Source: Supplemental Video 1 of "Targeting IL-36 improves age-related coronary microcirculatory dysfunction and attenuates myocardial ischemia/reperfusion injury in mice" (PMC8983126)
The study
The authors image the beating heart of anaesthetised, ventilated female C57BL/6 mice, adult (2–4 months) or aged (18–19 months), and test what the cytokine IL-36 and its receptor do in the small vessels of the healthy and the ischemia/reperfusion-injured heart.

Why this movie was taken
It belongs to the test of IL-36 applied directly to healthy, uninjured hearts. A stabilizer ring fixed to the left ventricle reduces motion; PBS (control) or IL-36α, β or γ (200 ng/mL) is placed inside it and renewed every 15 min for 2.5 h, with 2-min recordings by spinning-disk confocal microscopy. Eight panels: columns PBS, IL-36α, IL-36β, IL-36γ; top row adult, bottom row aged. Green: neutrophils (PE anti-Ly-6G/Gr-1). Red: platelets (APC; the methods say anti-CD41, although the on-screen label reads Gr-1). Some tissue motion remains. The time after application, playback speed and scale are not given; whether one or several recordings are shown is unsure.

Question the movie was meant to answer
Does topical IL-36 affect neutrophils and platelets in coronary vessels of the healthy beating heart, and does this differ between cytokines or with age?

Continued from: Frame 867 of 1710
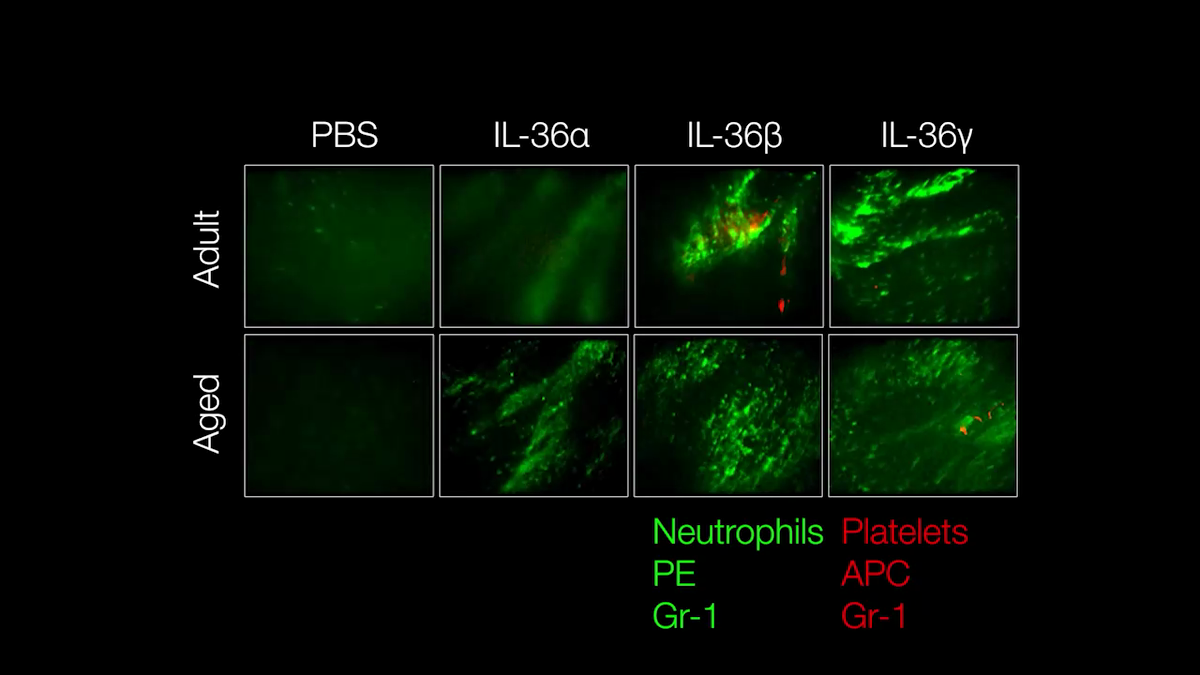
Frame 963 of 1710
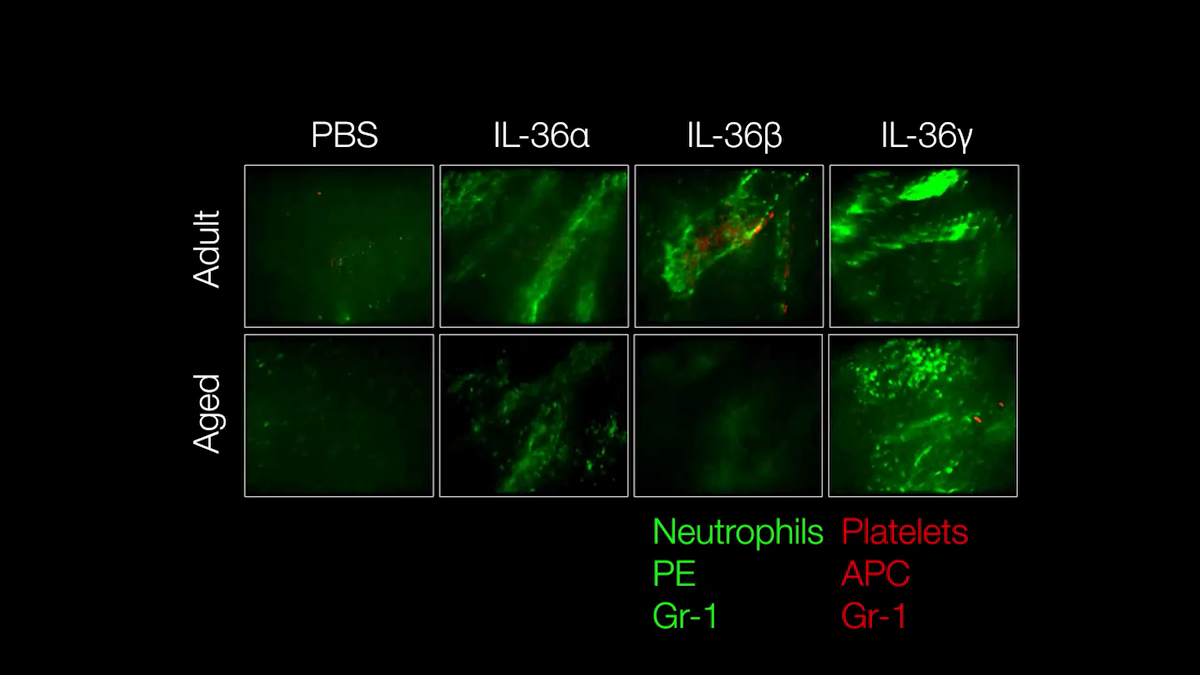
Platelets in the adult β heart stay lodged in a broad vessel whose margins hold neutrophils. The deposit fills the space between two neutrophil borders now, as it did earlier in the interval, and overlaps them where the vessel narrows. Between these views it vanished, platelets showed at the mass's far edge, and the straight vessel's clumps looked bulkier. These paired changes suggest the beating wall alternates between two depths, not that thrombus grows and dissolves.

Platelet streaks in the aged β heart returned clearly among sharp neutrophils, then clearly again while those cells were blurred, both times at their usual positions. This supports platelets held in capillaries.

The aged γ focus alternated between mixed and platelet-dominated, and now only small pieces show, as in earlier views from which it recovered. Neutrophils there resolve into a dense cluster and lower tracks.

The discrete platelet spots now seen in the adult PBS heart belong to its repeating recording, so they confirm only that minor platelet signal is basal. The aged PBS recording has also begun to repeat; its neutrophils, even at their clearest, remained separate.

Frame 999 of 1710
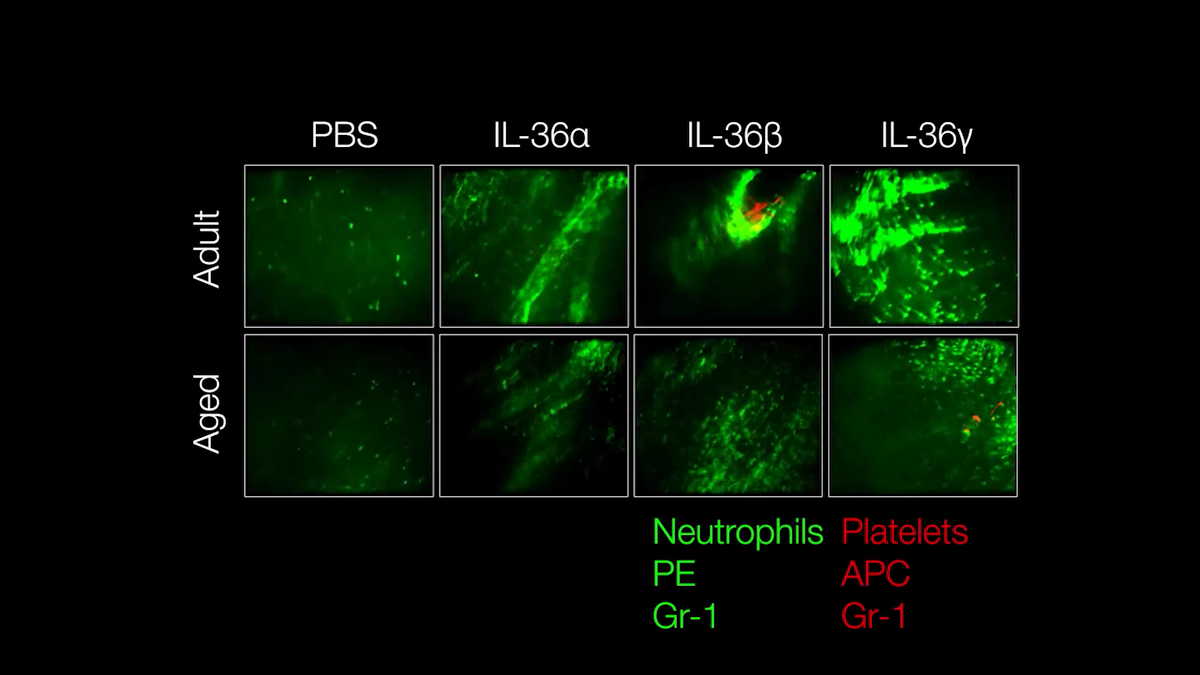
Platelets in the adult β heart still lie against a curved neutrophil margin, probably along a vessel wall. That margin appeared bordering a dark, platelet-free gap, and now, brightly in focus, it cradles a platelet patch that overlaps it. The straight vessel's lowest clump kept returning until this view displaced it, so retention fits better than sudden deposition.

The aged γ focus stayed in view throughout, as a rod, then a compact body with neutrophil overlap, and now a short chain with a curved string. This is a stable mixed microthrombus.

In the adult γ heart, neutrophils repeatedly surface between the large tracts, now densely enough to merge, consistent with capillary retention seen as the wall comes into focus, although this recording is repeating. Aged PBS neutrophils briefly showed as a well-populated but still separate field, so age alone contributes appreciably.

The mid-field platelet speckle recurred in the adult α heart. Its return in the two PBS hearts is only replay of their earlier views, so it adds nothing new about background. No clear platelet streaks came into view in the aged β heart.

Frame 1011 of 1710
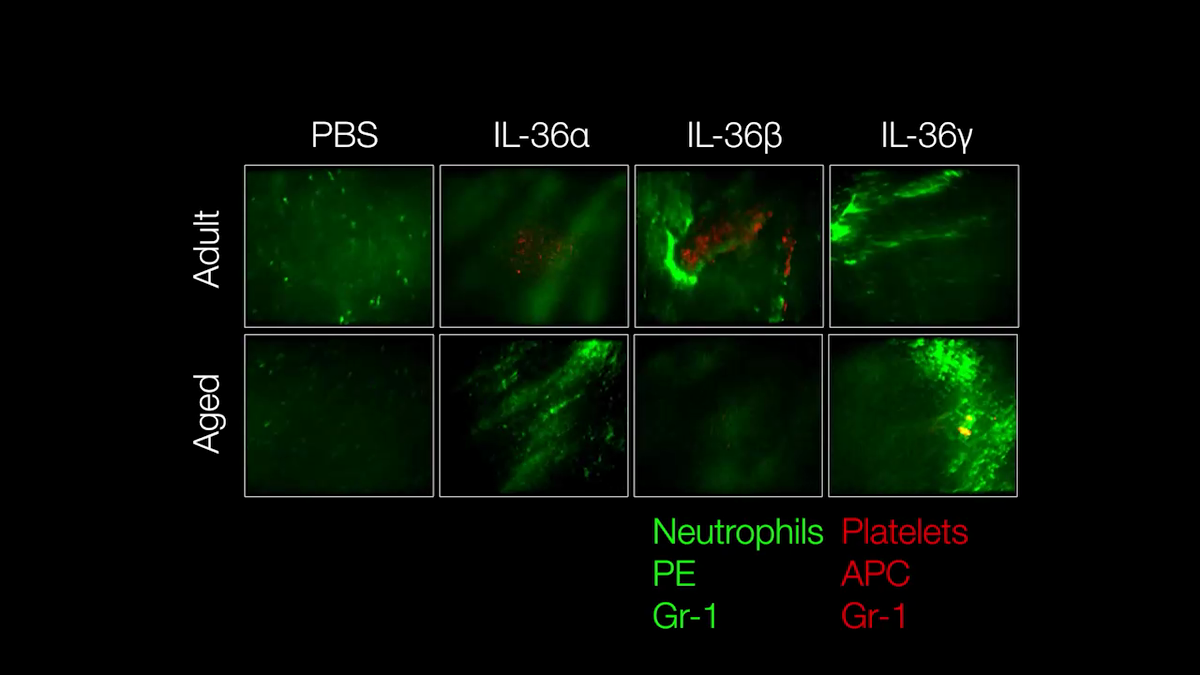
Platelets in the adult β heart remain lodged as one long deposit inside a neutrophil-bordered vessel. Over this interval, neutrophils showed alone, then with platelets interleaved throughout, then alone again; now a nearly continuous platelet band extends from the curved neutrophil margin with little neutrophil signal along it. Platelets in the straight vessel appear and vanish in step with the deposit, so wall motion explains these swings better than thrombus forming and dissolving. If the two markers were captured sequentially, motion could also alter their apparent overlap.

The aged γ focus passed from small pieces to a mixed body, then a smooth curved platelet rod, and is now compact and overlapping neutrophils within a dense neutrophil field. The rod argues against fragmentation: the pieces are probably partial views of one retained microthrombus.

Aged PBS neutrophils came sharply into view, numerous but still separate, in what is now a repeated recording. The mid-field platelet speckle over the blurred adult α tract is much denser than the one in PBS, so a true platelet excess with α is possible, though its place at mid-field in each heart keeps background in play.

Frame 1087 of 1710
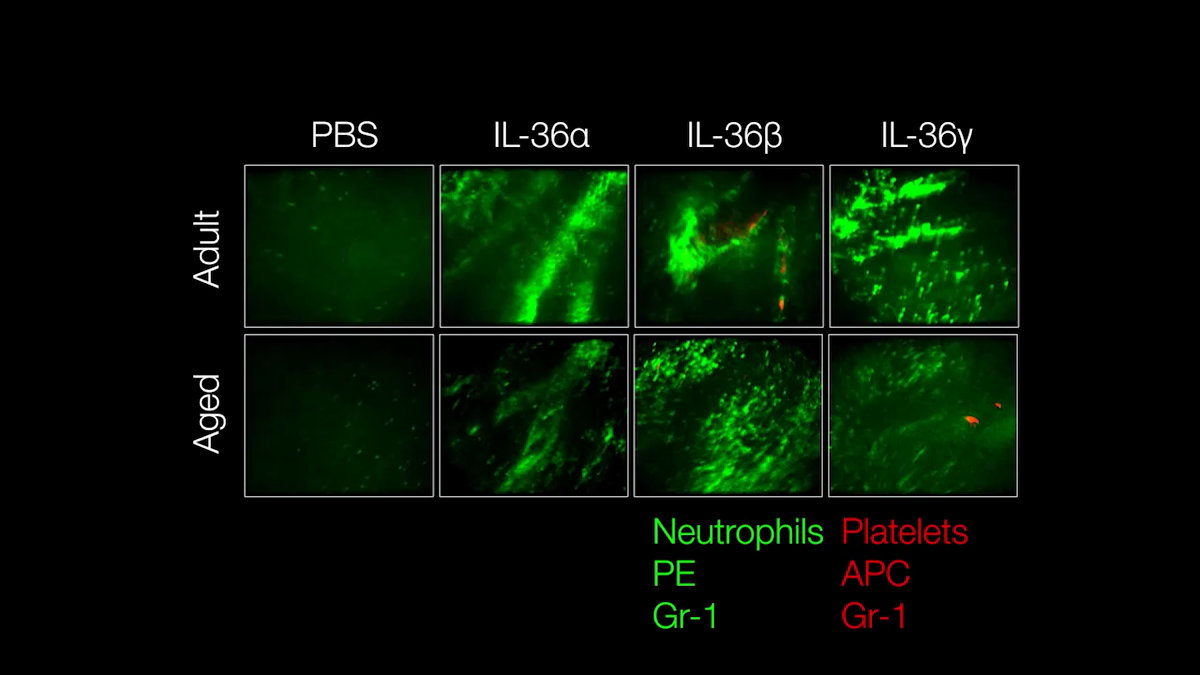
Neutrophils in the adult α and γ hearts occupy two vascular compartments, probably venules and the capillary bed between them. With the γ heart now in sharp focus, many discrete cells fill the muscle beyond the packed tracts; in the α heart, neutrophils also crowd the tissue beside the broad tract. My account of α loading was therefore too centred on a venule. Widespread capillary retention could raise flow resistance, though perfusion is not visible.

Platelets in the adult β heart remain lodged. The deposit gave way to neutrophils, reappeared in parts and now lies along the neutrophil border, while the straight vessel's lowest clump kept returning.

In the aged β heart, parallel platelet streaks stood out three times, among blurred and sharp neutrophils alike, always at the same positions. That supports platelets held in capillaries, and their visibility does not depend on how sharp the neutrophils are.

The two α hearts and the aged γ heart have begun to repeat their recordings, as the PBS and adult γ hearts already had. From here only the β hearts supply new views; the aged γ focus and string and the adult γ spot simply recur.

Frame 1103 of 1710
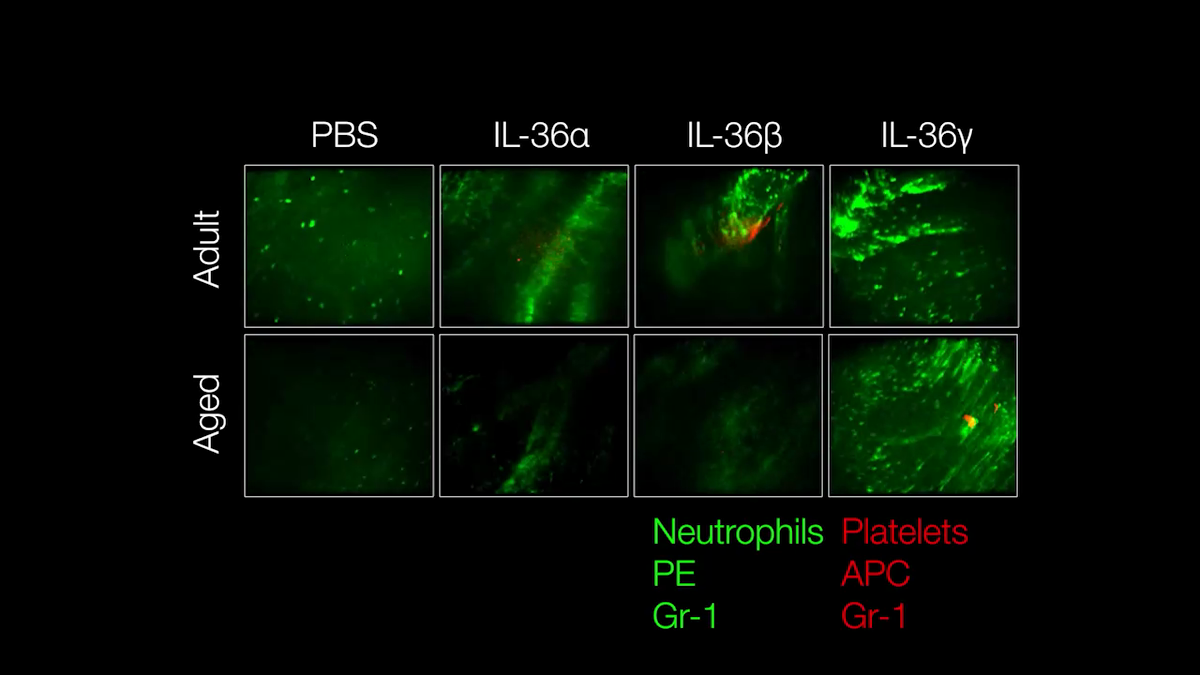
Platelets in the adult β heart remain lodged beside neutrophils. The wall's motion first brought the straight vessel's bulky clumps into view with little of the main deposit. The deposit then returned while that vessel showed only neutrophils, and it now lies cradled by neutrophils of the upper arm, overlapping them. My claim that the two platelet sites appear in step was therefore too strong: they probably lie at different depths. These reversals are too quick and repetitive to suggest thrombus forming and dissolving.

Neutrophils in the aged γ heart now resolve into many roughly parallel files, as expected for cells held in capillaries between aligned cardiomyocytes. The platelet focus lies among them, passing from a rod to small pieces and back to a compact, neutrophil-overlapping body, as it did when this stretch of recording first played.

The aged α heart's platelet spot shows again at its fixed site by the neutrophil tract, still most simply a small deposit, and the adult PBS pair of neutrophils sits where it did before. Both are repeats of earlier views, so they do not add to the evidence for retention.

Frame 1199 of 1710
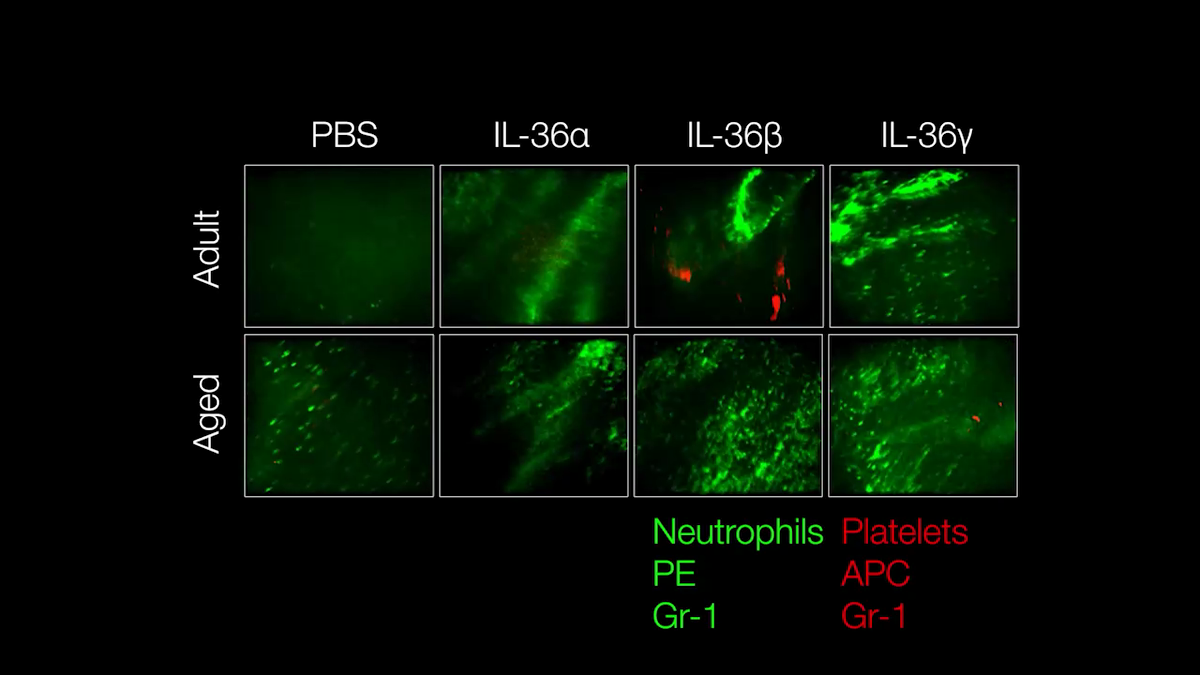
Platelets in the aged β heart appeared early in this interval as their most extensive set of parallel streaks, again at the usual positions and beside dim neutrophils, then dropped from view as the neutrophils crowded sharply. Repeated return to the same sites supports platelets held in capillaries.

Platelets in the adult β heart show at several sites, some with few neutrophils in view. The central patch, first cradled by the curved neutrophil margin, gave way to platelets interleaved through the neutrophil mass and then returned. Now a compact clump at the mass's far edge and bulky clumps in the straight vessel stand nearly free of neutrophil signal; these two sites tend to appear together, as parts of one depth would. Small pieces beside the lowest clump may lie in side branches.

Both β recordings have now begun to repeat, so all eight hearts are replaying earlier views and further returns say nothing new about stability.

In the adult γ heart, paired thin lines briefly traced what are probably a small vessel's margins; since Gr-1 antibodies can also bind Ly-6C, endothelial labelling is possible. Aged PBS neutrophils remain separate.

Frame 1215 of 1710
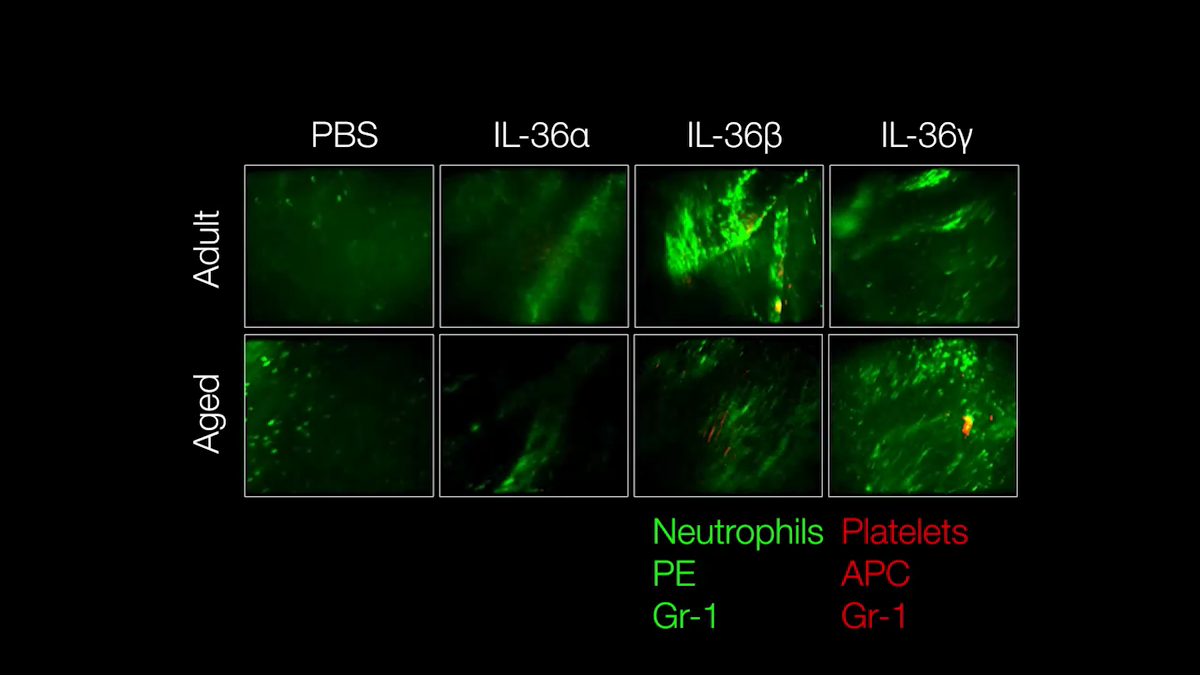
Platelets in the aged β heart probably sit in capillaries. Several parallel streaks now stand out along the muscle's grain, beside elongated but dimmer neutrophils, whereas the preceding sharp views showed none. Earlier the same streaks also stood out among sharp neutrophils, so a simple two-depth arrangement does not explain when they appear. Their fixed positions favour retention, though platelets repeatedly following the same capillaries are not excluded.

Platelets in the adult β heart were seen in parts, then spanned from the mass's far edge to the upper arm while the straight vessel's clumps looked bulky. Neutrophils now dominate both places, and the lowest clump carries both markers, consistent with a mixed microthrombus rather than platelets alone.

The aged γ focus went from small pieces to a nearly neutrophil-free rod, then back to a mixed body. The adult α speckle persisted through sharp and blurred views, so it does not depend on the tract's focus. PBS neutrophils stayed separate at both ages. All of these are repeats of earlier recording, so they show the arrangement of cells but not longer retention.

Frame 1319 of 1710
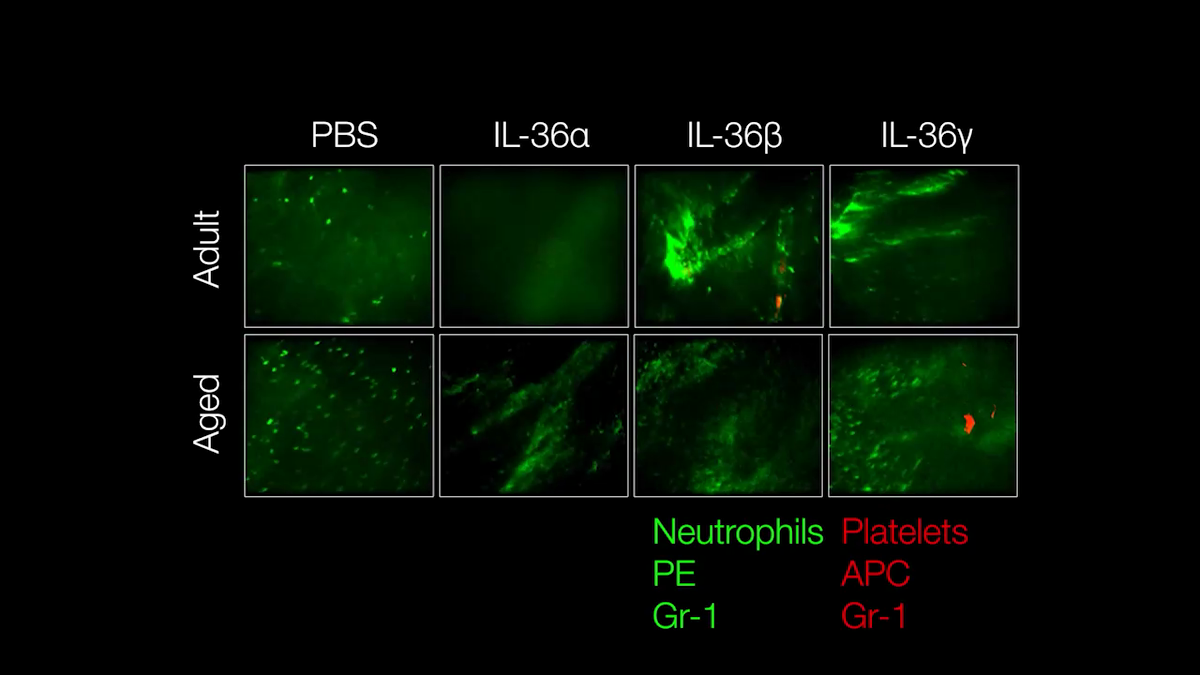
Neutrophils in the aged α heart now outline what is probably a branching venule. They filled its upper end as packed cells, then traced two roughly parallel margins, as expected if many adhere along the endothelium. One compact platelet spot appeared beside a side branch and is now gone from view; it lies at the site where spots have shown since early in the movie, which favours a small lodged deposit over a passing clump.

Platelets in the adult β heart changed view as before: the deposit was cradled by upper-arm neutrophils, then spanned the gap to the curved margin with little neutrophil overlap, then showed only at the far edge. All platelet sites briefly vanished, but the straight vessel's lowest clump has returned in place with some neutrophil overlap, so wall motion explains the gap better than embolisation.

Aged β platelet streaks returned several times at their usual positions, once among sharply focused neutrophils, and are now out of view. The aged γ focus is again bulky and nearly neutrophil-free, with its small neighbour, after its string briefly recurred. Aged PBS neutrophils are widespread but still separate, underlining the age-related baseline. The recordings are replaying, so these returns are not fresh evidence.

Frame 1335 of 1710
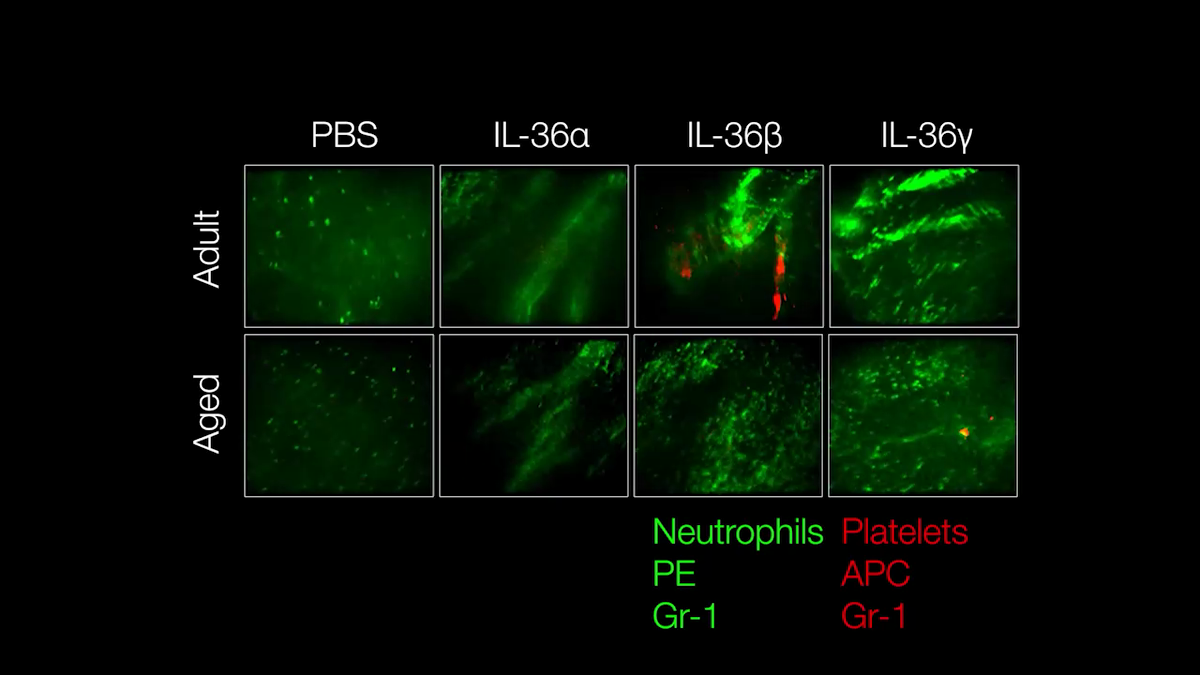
Platelets in the aged β heart again lie in parallel streaks, which returned while the neutrophils were dim and are now out of view as the cell field sharpens. They have shown among sharp neutrophils at other times, so depth alone does not explain when they appear; their fixed positions still suggest platelets retained in capillaries.

In the adult β heart, the upper-arm patch showed while the straight vessel's clumps were hidden, then the deposit reappeared mixed with neutrophils. Now the clumps form a nearly continuous, neutrophil-poor column, with more platelets at the far edge. The column suggests partial occlusion, though not new growth, since flow is unseen, the same clumps recently carried both markers, and this stretch of recording has played before.

In the aged γ heart, the focus ends compact with neutrophil overlap. A narrow neutrophil track now leads toward it, roughly where the platelet string briefly recurred, supporting a shared small vessel. The platelet spot beside the aged α tract and adult γ's tiny spot also recurred, as expected of a replay. PBS neutrophils stayed separate.

